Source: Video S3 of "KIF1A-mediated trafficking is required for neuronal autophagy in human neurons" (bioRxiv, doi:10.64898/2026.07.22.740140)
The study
The authors use human iPSC-derived cortical-like neurons (KOLF2.1J line, NGN2-induced), either wild type or gene-edited in the kinesin-3 motor KIF1A, and examine axonal transport, lysosomes and autophagy.

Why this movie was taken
It belongs to a set of four comparing two regions of the proximal axon in wild-type and KIF1A-null (C92*) neurons. This one is a wild-type neuron at DIV21, live, transfected with mNeon-LAMP1, which labels lysosomes and late endosomes (bright on grey). The field is the axon just distal to the axon initial segment, beyond about 60 µm from the soma; Video 1 shows the initial segment of the same neuron. Single panel, spinning disk confocal, 100x objective. The text and arrow mark the anterograde direction (away from the soma), towards the top of the frame. Recorded at 5 frames per second for 5 min, played at 30 fps; many frames in the file are repeats. No clock or scale bar is seen in the first and last frames.

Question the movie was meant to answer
How many LAMP1-labelled organelles are present in this region of the axon, and how, if at all, do they move?

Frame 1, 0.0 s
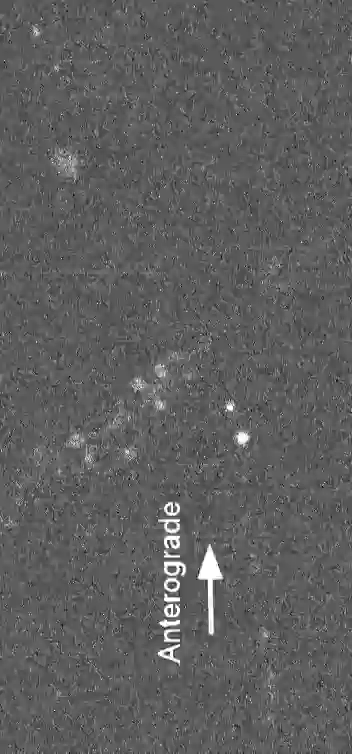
This is the axon of a human cortical-like neuron just past the initial segment, where its microtubules run almost uniformly plus-end outward. Along such tracks kinesins, including the kinesin-3 KIF1A, carry cargo away from the soma, and dynein brings it back. LAMP1 sits in the membrane of late endosomes and lysosomes, and also marks precursors bringing lysosomal proteins from the soma, so mNeon-LAMP1 reports a mixed pool, not only degradative lysosomes. In other neurons, outgoing organelles supply the distal axon, where they can fuse with autophagosomes that mature as dynein carries them home. Because this neuron has its KIF1A, the movie sets the normal load and traffic against which the null can be compared.

At the start the LAMP1 organelles are sparse. Two compact, bright ones lie close together, a looser group of dimmer ones follows an oblique path beside them, and a few faint ones are scattered elsewhere. The axon's outline is not visible, so I cannot assign each to it; the oblique group may belong to a crossing neurite, and the diffuse patch further distally may be out of focus. The brighter pair probably carries more LAMP1 or is larger. A single frame cannot separate paused organelles from moving ones.

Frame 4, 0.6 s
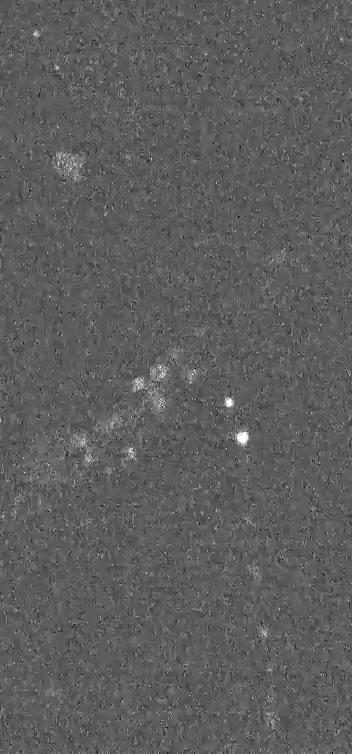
Most LAMP1 organelles hold their places over this short interval, so they are not on a sustained run just now. The larger bright organelle is stationary, and its smaller neighbour has moved at most a fraction of the gap between them, slightly anterograde. That could be a brief motor-driven step or jiggling on a tether, and is too little to call transport. In other axons, such pauses can reflect opposing kinesin and dynein, inactive motors, or anchoring to actin or ER; nothing here separates these.

Faint signals proximal to the pair fall roughly in line with it, parallel to the arrow, so the pair probably sits in the labelled axon. One of them, between the pair and the most proximal spots, is clearer than before. It may be a dim carrier entering, but it is near the noise and I cannot trace its direction. The oblique group keeps its overall arrangement with only flickering brightness, still compatible with a separate neurite.

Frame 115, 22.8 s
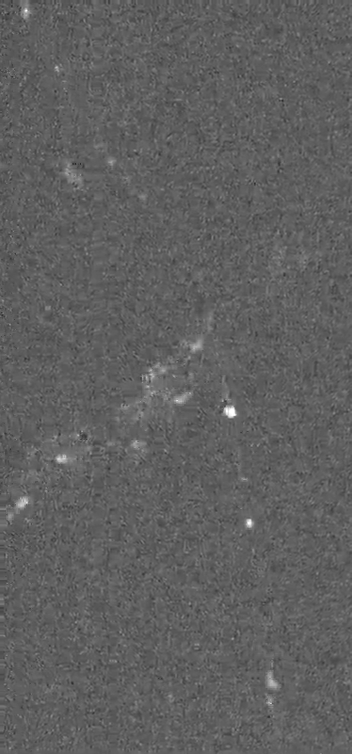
LAMP1 organelles now make fast runs in both directions between pauses, so the bright pair was only briefly at rest. The smaller one is gone from its site by 1.8 s. The larger edges outward from about 2.4 s, then dims and lingers where the axon meets the oblique group, so it has probably lost focus there. An outgoing organelle emerges beyond that point at 4.8 s and reaches the distal edge by about 9.6 s, probably the smaller neighbour carried by a kinesin. A different bright organelle comes in from the distal end at 1.8 s, stops by about 3.6 s and rests there while the outgoing one passes it.

From about 12 s this organelle and a second one, in from the distal edge at 10.2 s, run toward the soma together, probably on dynein, and fade near the crossing by about 15 s. A pair reappears mid-axon at 17.4 s, on time to be these two. By 19.2 s one runs on somaward while its partner stops, so the two are not firmly coupled.

The proximal dim organelle creeps slightly somaward without a sustained run. The oblique group rearranges only locally, still compatible with another neurite.

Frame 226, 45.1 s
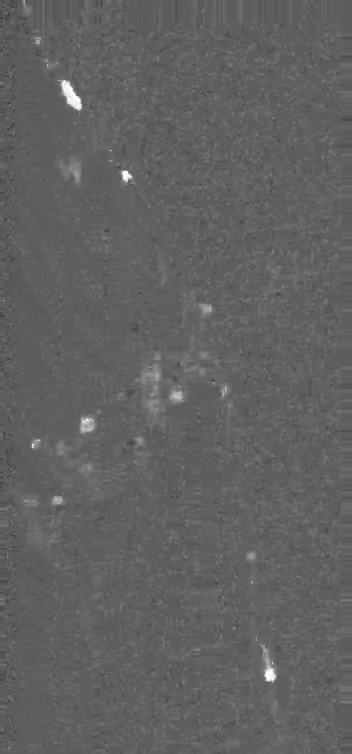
LAMP1 organelles keep passing through the axon, and the same stretch holds both a long pause and fast traffic. Two bright organelles come in from the distal end and run toward the soma in turn, probably on dynein. The first, from about 27 s, dims where the axon meets the oblique group, then passes the parked mid-axon organelle near 34 s and reaches the proximal organelles by about 39 s. The second, from 32.4 s, slows and dims at the same crossing by about 39 s. The parked organelle barely shifts from 22.8 to 38.7 s, even as the other passes, and is then lost from its site. Its smaller partner steps somaward and probably joins the proximal organelles by about 32 s.

Two smaller organelles emerge distal to the crossing at about 41 s and run outward, probably on kinesins. They may include the parked organelle or the second returning one after a reversal, but the loss of focus at the crossing hides their origin. At 45.1 s one of them is still moving outward as a large organelle, in from the distal end since 43.8 s, runs toward it.

All these positions fall on one continuous line, strengthening its assignment as the axon. Faint marks along it may be compression residue, so I would not count them. The oblique group shifts mostly slowly and locally, unlike the axonal traffic.

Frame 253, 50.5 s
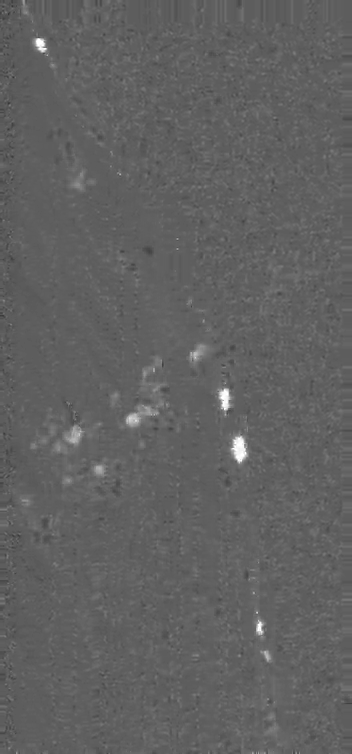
The axon is carrying LAMP1 organelles both ways at once, and here the runs can be followed. The large, bright distal organelle makes a sustained run toward the soma from 45.1 to 48.7 s, probably driven by dynein. Its smaller neighbour, which has been moving outward, passes it near 46.1 s and continues distally, with a pause at about 47.7 to 48.7 s before resuming. A second outgoing carrier ahead of it leaves the distal edge by about 47.5 s. This outward motion fits a kinesin such as KIF1A, though the movie cannot identify the motor. The large and small organelles probably ride separate microtubules or different sides of one; they separate cleanly, so I see no lasting fusion.

Near the old mid-axon pause site, a dim organelle becomes bright by about 48 s, probably by coming into focus. The large one reaches it, and two stand apart at 50.5 s, probably because it passed, though an identity swap is possible. Its elongation along the path may partly be motion blur.

The brightest proximal organelle also runs somaward from 45.1 s and fades at the proximal edge by about 48 s, probably leaving toward the soma.

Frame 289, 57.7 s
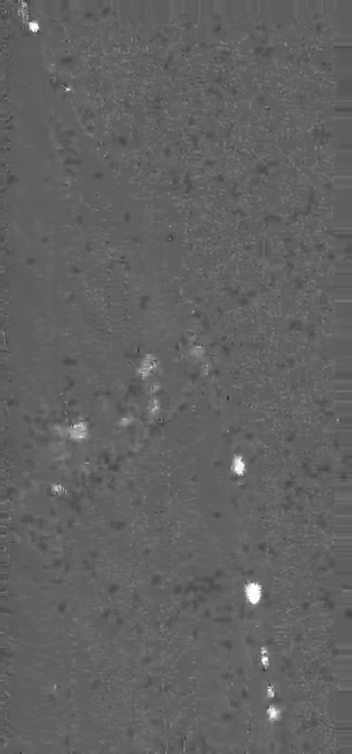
Both bright mid-axon LAMP1 organelles now run toward the soma, but not together, so each appears to be driven independently. The larger creeps at first, makes most of its run between 51.7 and 54.1 s, then stops just distal to the dim proximal organelles. Its smaller partner stays put until about 52.9 s, follows by 55.3 s, and halts by 56.5 s close to where the larger one had rested. Dynein probably powers both runs. The shared stopping place hints at a local obstacle or tether, although two stops could coincide by chance.

Distally, the outgoing organelle pauses at 51.7 to 52.9 s and has left by 54.1 s; a bright one is back at that edge by 56.5 s and sits further in at 57.7 s, either the same organelle reversed or another returning. A brighter organelle also appears at the proximal end at 56.5 s and edges outward, perhaps newly arriving from the soma. The oblique group still shifts only locally.

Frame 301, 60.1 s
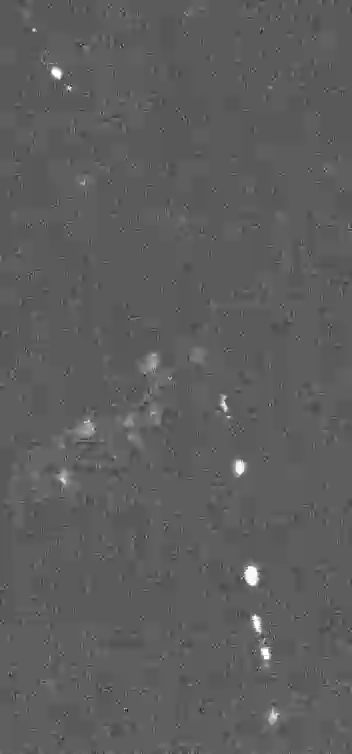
LAMP1 organelles in this axon can reverse. The largest, which had just run toward the soma, waits until about 58.1 s, steps outward by 59.3 s, then stops again. This suggests that it keeps both kinesin and dynein on board and that the balance between them shifted, although recoil from a tether could also move it this far. Its smaller partner stays where it halted, so the step is not drift of the whole axon.

Smaller carriers travel outward behind it. One closes on the dim proximal organelle and cannot be told apart from it by 58.9 s. At 60.1 s two are separate, the leading one further out, which fits passing or brief contact better than lasting fusion. The brighter organelle at the proximal end holds its place, weakening my suggestion that it was moving in.

Distally, the returning organelle runs steadily somaward, probably on dynein, toward a small stationary one. A faint organelle now lies distal to the halted partner, origin unresolved.

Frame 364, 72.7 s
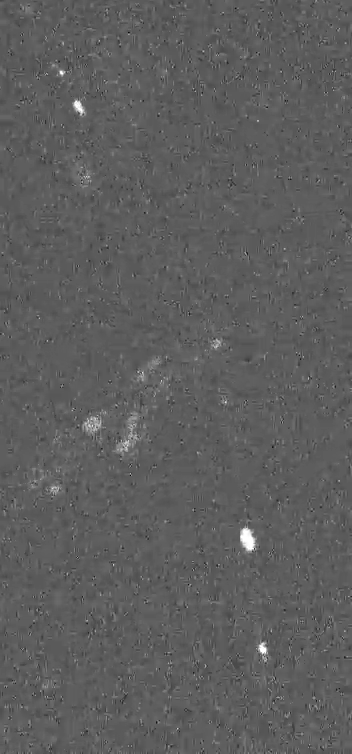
The largest LAMP1 organelle makes full runs in both directions, which supports kinesin and dynein both working on one organelle and makes tether recoil an unlikely explanation. It holds until 64.3 s, runs toward the soma by about 65.3 s, and parks beside the dim proximal organelle until about 71 s. It then runs outward past its earlier resting place by 72.7 s. The dim neighbour stays behind, so the contact was not fusion or firm coupling.

Its smaller partner also turns round: it steps outward at about 61 to 62 s, then runs somaward, passes the largest organelle near 65 s, overlaps the dim neighbour at about 66.5 s and leaves toward the soma after 67.3 s. The organelle at the proximal end fades by 68.5 s, leaving this stretch emptier.

Distally, the returning organelle slips past the small stationary one, reverses at about 62 s, passes it again and leaves the field outward by about 69 s after pausing near the edge. Reversal is therefore not peculiar to the largest organelle. Two slender carriers also run outward from the middle of the axon, one reaching the distal edge by about 69 s and one still under way at 72.7 s, probably on kinesins. The oblique group still shifts only locally.

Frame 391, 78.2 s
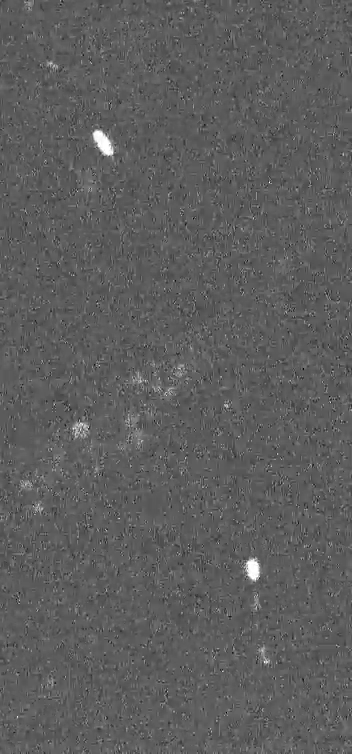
The largest LAMP1 organelle reverses yet again, so its outward run did not commit it to leaving for the distal axon. It moves outward until 73.7 s and almost stops by 74.5 s. It then heads back toward the soma, fastest between 75.4 and 76.4 s and slowing by 78.2 s. The return is slower overall than the outward run. It turns in open axon with no visible partner, which fits a changing balance between kinesin and dynein better than collision, although an unlabelled obstacle is possible.

Distally, a slender bright organelle runs outward past the small stationary one and leaves the field after 74.5 s, probably carried by a kinesin. By 76.4 s a larger one enters and runs somaward, probably on dynein. Its size suggests a different organelle rather than a reversal. The small one again barely moves, so it blocks neither direction.

The dim proximal organelle stays nearly in place, and a faint one appears distal to it at 78.2 s, origin unresolved.

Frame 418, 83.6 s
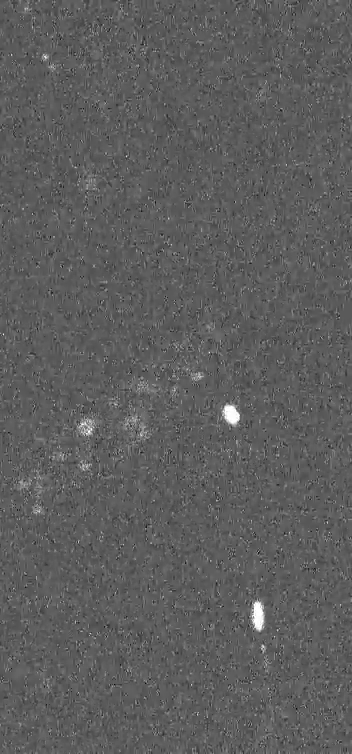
Both bright LAMP1 organelles are heading for the soma, each on its own schedule, probably powered by dynein. The distal one keeps the steady, fast pace it entered with until about 81 s, crossing a tenth of the visible axon roughly every second, then slows to a stop in the middle of the axon by about 83 s. It dims at about 81 to 81.8 s beside the end of the oblique group and is bright again by 82.6 s. The unbroken path shows one organelle throughout, probably leaving focus where the axon passes over or under another process. That favours the oblique group being a separate, crossing neurite.

The largest organelle rests until about 81.8 s, then picks up speed somaward, and by 83.6 s is close to the dim proximal organelles. Its earlier slowing was therefore a pause within a return trip. During that rest, a faint carrier just proximal to it at 78.2 s seems to lie just distal at 80.0 s, which fits outward passing, though it is near the noise. If so, a parked lysosome does not block the axon.

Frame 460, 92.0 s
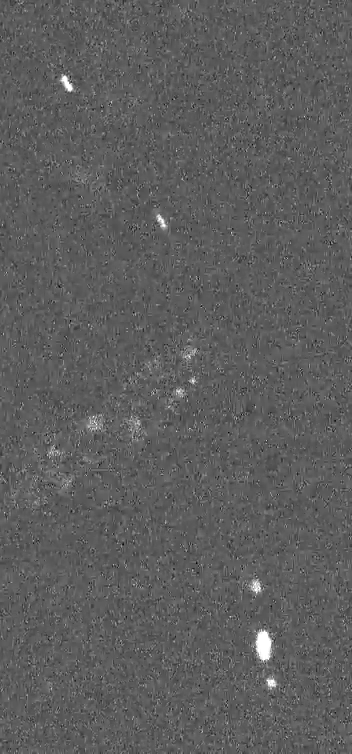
LAMP1 organelles from both directions converge on one short stretch of proximal axon. The distal bright organelle rests until about 85.0 s, then runs quickly toward the soma and reaches the other, already parked there, by 87.8 s, probably on dynein. Meanwhile a smaller organelle enters from the soma side by about 84.4 s and moves outward to join them, probably on a kinesin. The bright organelle had stopped near here before, so a local obstacle or tether is again plausible.

They cannot be resolved by 90.6 s, but at 92.0 s one large organelle has a dimmer one distal to it and a small one proximal. The dimmer one may be the outgoing carrier, having passed. Only one of the two large organelles is now distinct; overlap, exit toward the soma or fusion could all explain that.

Distally, slender carriers run both ways. One comes out of the middle of the axon from about 85.4 s and reaches the distal part by about 88 s, probably on a kinesin. Others enter at the distal edge; one of these runs somaward until about 89.5 s, pauses for about 1.5 s and is running again by 92.0 s, probably on dynein. The oblique group still shifts only locally.

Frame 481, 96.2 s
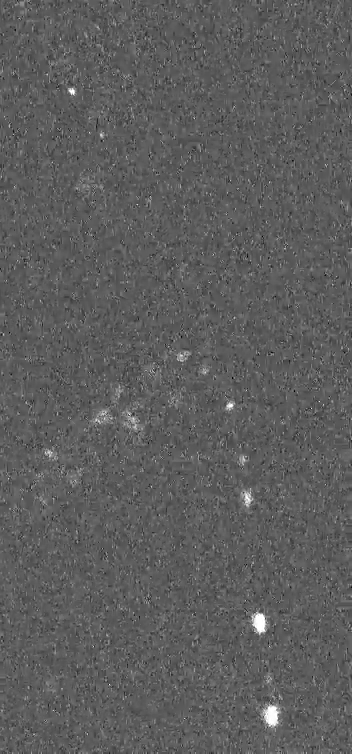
The two large LAMP1 organelles had met without fusing. They separate at 92.6 s, so overlap explains why only one was distinct before, and fusion or exit no longer does. One runs somaward until about 94.8 s, then stops, probably on dynein. The other creeps slightly outward, so their shared halt did not couple them.

The dimmer outgoing carrier moves outward from 92.6 to 94.2 s, pauses, and is further out by 96.2 s, probably kinesin-driven. A fainter organelle trails it at 94.2 s but may lead it at 96.2 s, perhaps having passed while the first was paused.

Distally, two slender carriers run somaward in succession, the second separating from the small, nearly stationary organelle after 92.0 s. The first dims on approaching the oblique group, then probably re-emerges beyond it by 94.2 s and stops by 95.4 s. The second also dims there, supporting a focus change along that stretch of axon rather than loss of LAMP1.

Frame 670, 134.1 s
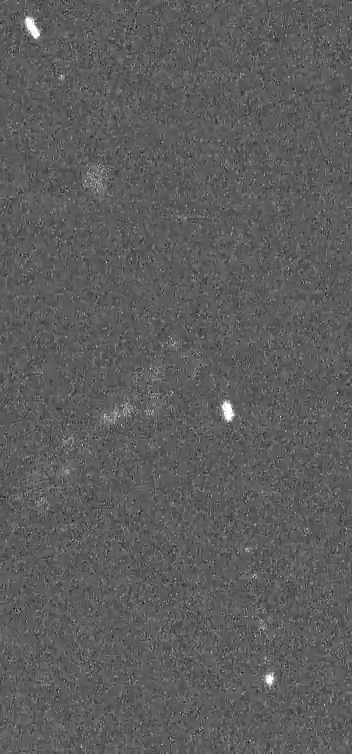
The largest LAMP1 organelle advances in steps away from the soma but reverses twice, so its outward progress is repeatedly undone. It holds until about 104.5 s and steps outward at about 105 and again at 110 to 112 s. At about 120 s it meets a smaller organelle that has come somaward in stages since about 104 s. The largest backs toward the soma until about 122 s, runs outward again, and turns somaward once more by 133.5 s, having dimmed beside the oblique group. Kinesin and dynein probably alternate on it. The smaller organelle separates on the soma side from about 126 s, runs somaward and halts by 129 s in the proximal stretch where others stopped, so the two passed without fusing.

The other large organelle edges toward the soma, dims after about 99.5 s and is gone by 105 s, leaving the field or focus.

Distally, two slender carriers run outward and leave at about 104 and 111 s, probably on kinesins. A small organelle halted there since about 98 s creeps outward after 115 s, so its long halt was reversible. The bright distal organelle at 134.1 s has only just come in from the distal end.

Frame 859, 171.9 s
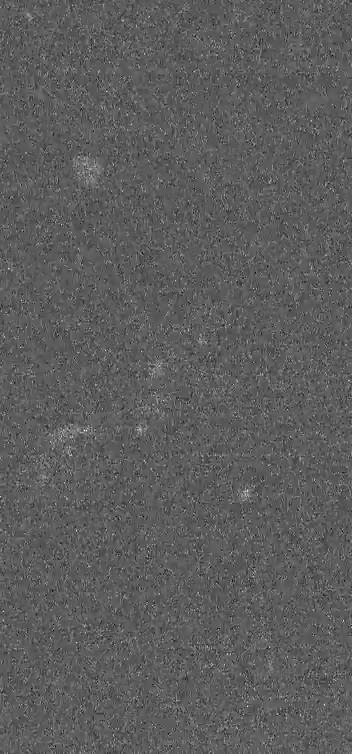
The axon's LAMP1 load rises and falls within seconds as organelles enter and leave, so this stretch acts more as a corridor than a store. Three bright organelles travel somaward in turn, probably on dynein. The mid-axon one pauses, steps briefly outward at about 142 s, then leaves toward the soma by about 148 s. The one that came in distally at 134.1 s dims at the crossing with the oblique group near 140 s, reappears beyond it, slows, and reaches the proximal stretch by about 160 s. A third enters at 144.3 s, dims at the same crossing and arrives close behind by about 162 s. They meet in the proximal stretch, consistent with a local pause zone, and nothing bright remains there after about 166 s, probably through exit toward the soma.

Two smaller organelles then leave this zone outward, probably on kinesins. One starts at about 161.5 s, pauses, runs from about 166 s and dims at the crossing by 171 s. The other starts at about 164.7 s, pauses well distal to the zone from 169.5 s, and is the dim organelle still distinct at 171.9 s. Their origin in the cluster is unresolved, so one may be an arrival that reversed.

The oblique group persists and only rearranges locally, but it is fading, so some bleaching or focus change is likely alongside the departures.

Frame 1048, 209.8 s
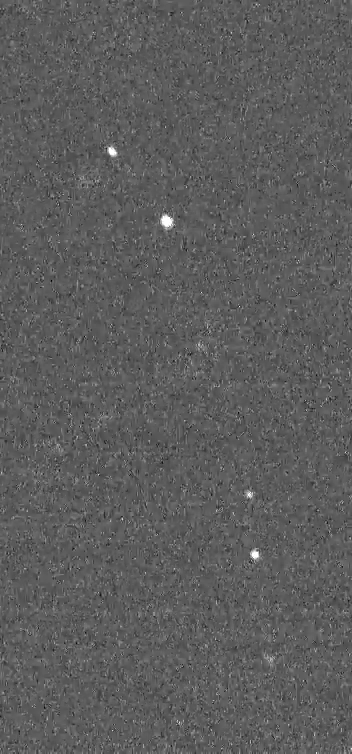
The axon nearly empties of LAMP1 organelles, then refills from both ends within about 20 s, as expected of a corridor supplied in bursts. Outgoing organelles run on beyond the crossing and leave the distal edge at about 177 and 184.5 s, probably on kinesins. Only faint signals remain until about 189 s, when a bright organelle enters from the soma side and moves outward in steps to the middle of the axon by about 202.6 s. There it meets one that had come in distally at 192.4 s and run somaward through the crossing. Afterwards one organelle heads somaward, part of the proximal pair by 209.8 s, and another emerges distal to the crossing at about 205 s, moving outward; passing fits better than two reversals, though focus loss hides the exchange.

Two large organelles enter distally at about 202.6 and 205 s and run toward the soma, probably on dynein. The first, stretched by fast motion at 203.6 s, dims into the crossing after 206 s. The second has just halted and is the larger distal organelle at 209.8 s; the smaller one beyond it is the outgoing carrier. A lesser organelle reverses twice distally between about 198 and 201 s. A faint organelle near the soma side stays put.

The oblique group and diffuse patch have faded while new arrivals are still bright, which fits bleaching of residents better than a field-wide focus loss.

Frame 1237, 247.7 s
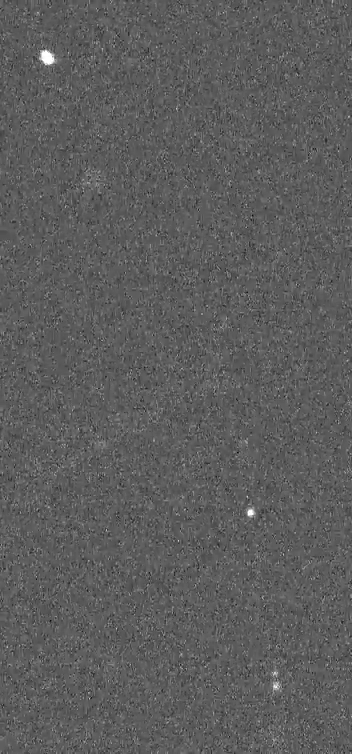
The axon now carries both large LAMP1 organelles that came in from the distal end most of the way to the soma, probably on dynein. One is dim within the crossing at 209.8 s; the other rests distal to it until about 212.5 s, then runs into it. Both regain brightness just proximal to the crossing by about 218 s, rest close together until about 221 s, then move on separately. The more elongated one runs out toward the soma by about 230.5 s. The compact, brighter one pauses twice, parks in the proximal stretch from about 240 s and is gone by 245.5 s. Each trip is made in stages, with long halts between runs.

The proximal pair also shifts somaward by 216.0 s, its members drawing closer. One then turns outward while the other continues toward the soma by about 220 s, so they were not coupled.

Distally, one carrier runs outward and leaves by about 233 s, probably on a kinesin, and smaller ones enter and run somaward from about 235 s. The organelle in mid-axon at 247.7 s has come from the distal side, running somaward from 244 s and halting at about 246.3 s. The large distal organelle at 247.7 s came in at the distal edge at about 243.5 s and has halted after a short somaward run, so arrivals still replace departures.

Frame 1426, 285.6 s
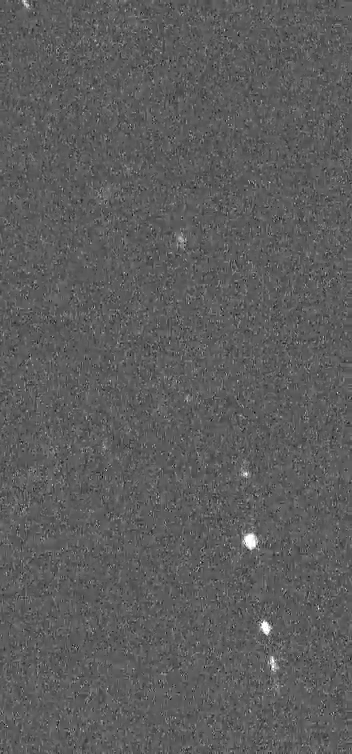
The largest LAMP1 organelle makes a long net trip toward the soma in stages, probably on dynein, and can be followed throughout. It runs from about 249 to 252 s, steps outward until 253.7 s, rests, and runs again from 258 to 260.3 s. It then creeps outward until about 268 s before turning somaward through the crossing by 271 s, slows until about 281.5 s, and moves further in by 285.6 s. Outward steps within a return trip fit kinesin and dynein sharing the organelle.

The mid-axon organelle leaves its halt at about 248 s and reaches the proximal stretch by about 253.5 s, probably also on dynein. One small organelle stays parked there from about 254 to 284 s, which strengthens the idea of a local tether. Its neighbours do not stay: a cluster beside it loosens from about 266 s and several dim carriers move outward along the axon. One passes the large organelle at about 283 s and reappears beyond the crossing at about 285 s, still moving outward, while another leaves the distal edge at 285.6 s, both probably on kinesins. The small organelle just distal to the large one at 285.6 s is different: it stays put as the large one passes it.

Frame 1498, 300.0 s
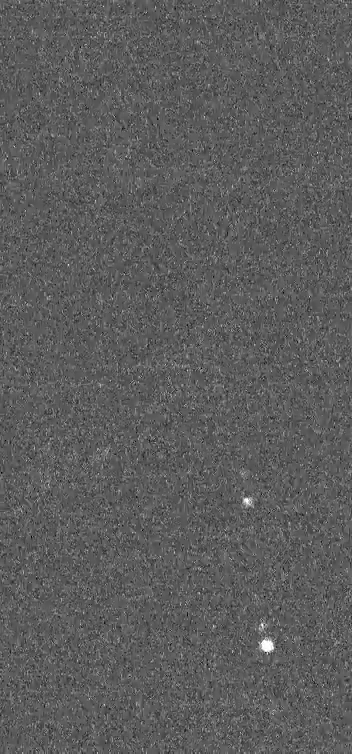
The largest LAMP1 organelle resumes its trip toward the soma, pausing at about 287 s, running again from 288.0 to 290.4 s, probably on dynein, then parking in the proximal axon from about 292.8 s with only small shifts. A smaller organelle edges outward, passes it between 288.0 and 290.4 s, then makes a quick run, a slow phase and another advance, probably on a kinesin. A faint carrier probably passes outward too: it lies just proximal to the parked organelle at 297.6 s and one lies just distal at 300.0 s. Parking thus does not block the axon.

The small organelle that the largest had passed stays put and grows faint. Distally, the slender carrier beyond the crossing runs steadily outward and leaves at the distal edge by about 289.5 s, probably on a kinesin, after which the distal half is nearly empty.

Over five minutes this wild-type axon holds few LAMP1 organelles at once, moving both ways with pauses and reversals. The largest organelles in the distal half mostly come in from the distal end and head for the soma, whereas the outgoing ones are smaller and more slender.

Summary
Lysosomes and late endosomes travel along axonal microtubules, probably outward on kinesins and somaward on dynein. LAMP1 marks this mixed pool, including carriers not yet degradative. Here the axon works more as a corridor than a store. From 0 to 45 s the bright pair leaves its pause site while organelles already run both ways. From 45.1 to 50.5 s, a large organelle ran somaward while a smaller one ran outward past it. The largest organelle reversed repeatedly between 57.7 and 78.2 s and again between 120 and 134 s, and smaller ones reversed too, so one run did not fix an organelle's destination. Two large organelles met at 87.8 s and separated at 92.6 s without fusing. Between 134 and 166 s three bright organelles passed somaward in turn. Outgoing carriers then left the distal edge at about 177 and 184.5 s, and the axon was nearly empty until about 189 s. It refilled from both ends by 209.8 s. Two large organelles that entered distally at 202.6 and 205 s reached the soma side in stages, and another, in from 243.5 s, parked near 292.8 s while smaller carriers passed it.

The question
The movie answers partly: clearly that organelles are few and mobile, less clearly how many there are in total. Usually about three to five are distinct in the axon at once, with none clearly visible near 187 s and about seven at the busiest moments. These counts exclude the oblique group and may miss dim or unfocused organelles. They move both ways with fast runs, pauses, reversals and passing. In the distal half I traced about 18 outward and 24 somaward fast stretches, some belonging to the same organelle. Organelles leaving and re-entering the field or focus prevent a count of individuals, and without a scale bar I cannot give density or true speed. One wild-type axon cannot show what KIF1A contributes. In the matched null axon (Video 4) most signals stay in place and far fewer sustained runs are seen, mostly late in the movie, but that too is a single neuron.

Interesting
1. The nine brightest runs in the distal half all head for the soma; outgoing organelles are smaller and often slender. In other neurons, outgoing LAMP1 carriers are generally small and weakly degradative, and returning ones larger and more degradative (PMC13734103), so this axon may show both kinds. I am confident of the size difference, but LAMP1 alone does not report degradation. A cathepsin activity or acidity probe imaged with LAMP1, plus an autophagosome marker, would test it.

2. Organelles repeatedly stop in one proximal stretch, one of them from about 254 to 284 s, and the largest turns in open axon without a visible partner (73–78 s). A local tether, such as actin or ER, could cause the stops. For the turns, purified dynein and a kinesin-3 on one vesicle are enough to give runs, pauses and reversals (PMC10662051). I am confident of the stops and reversals, less so of their causes. Dwell maps with actin, ER and microtubule-end markers, and tagged KIF1A and dynein on single organelles in wild-type and null axons, would help.

3. The oblique group mostly rearranges locally while axonal organelles run past, and axonal organelles dim each time they pass its end. It probably occupies a crossing neurite at another depth, perhaps a dendrite or another cell's process. I am fairly sure it is separate, unsure what it is; its steady fading while new axonal arrivals stay bright fits bleaching. A membrane fill with MAP2 and ankyrin-G staining, plus z-stacks, would identify it.

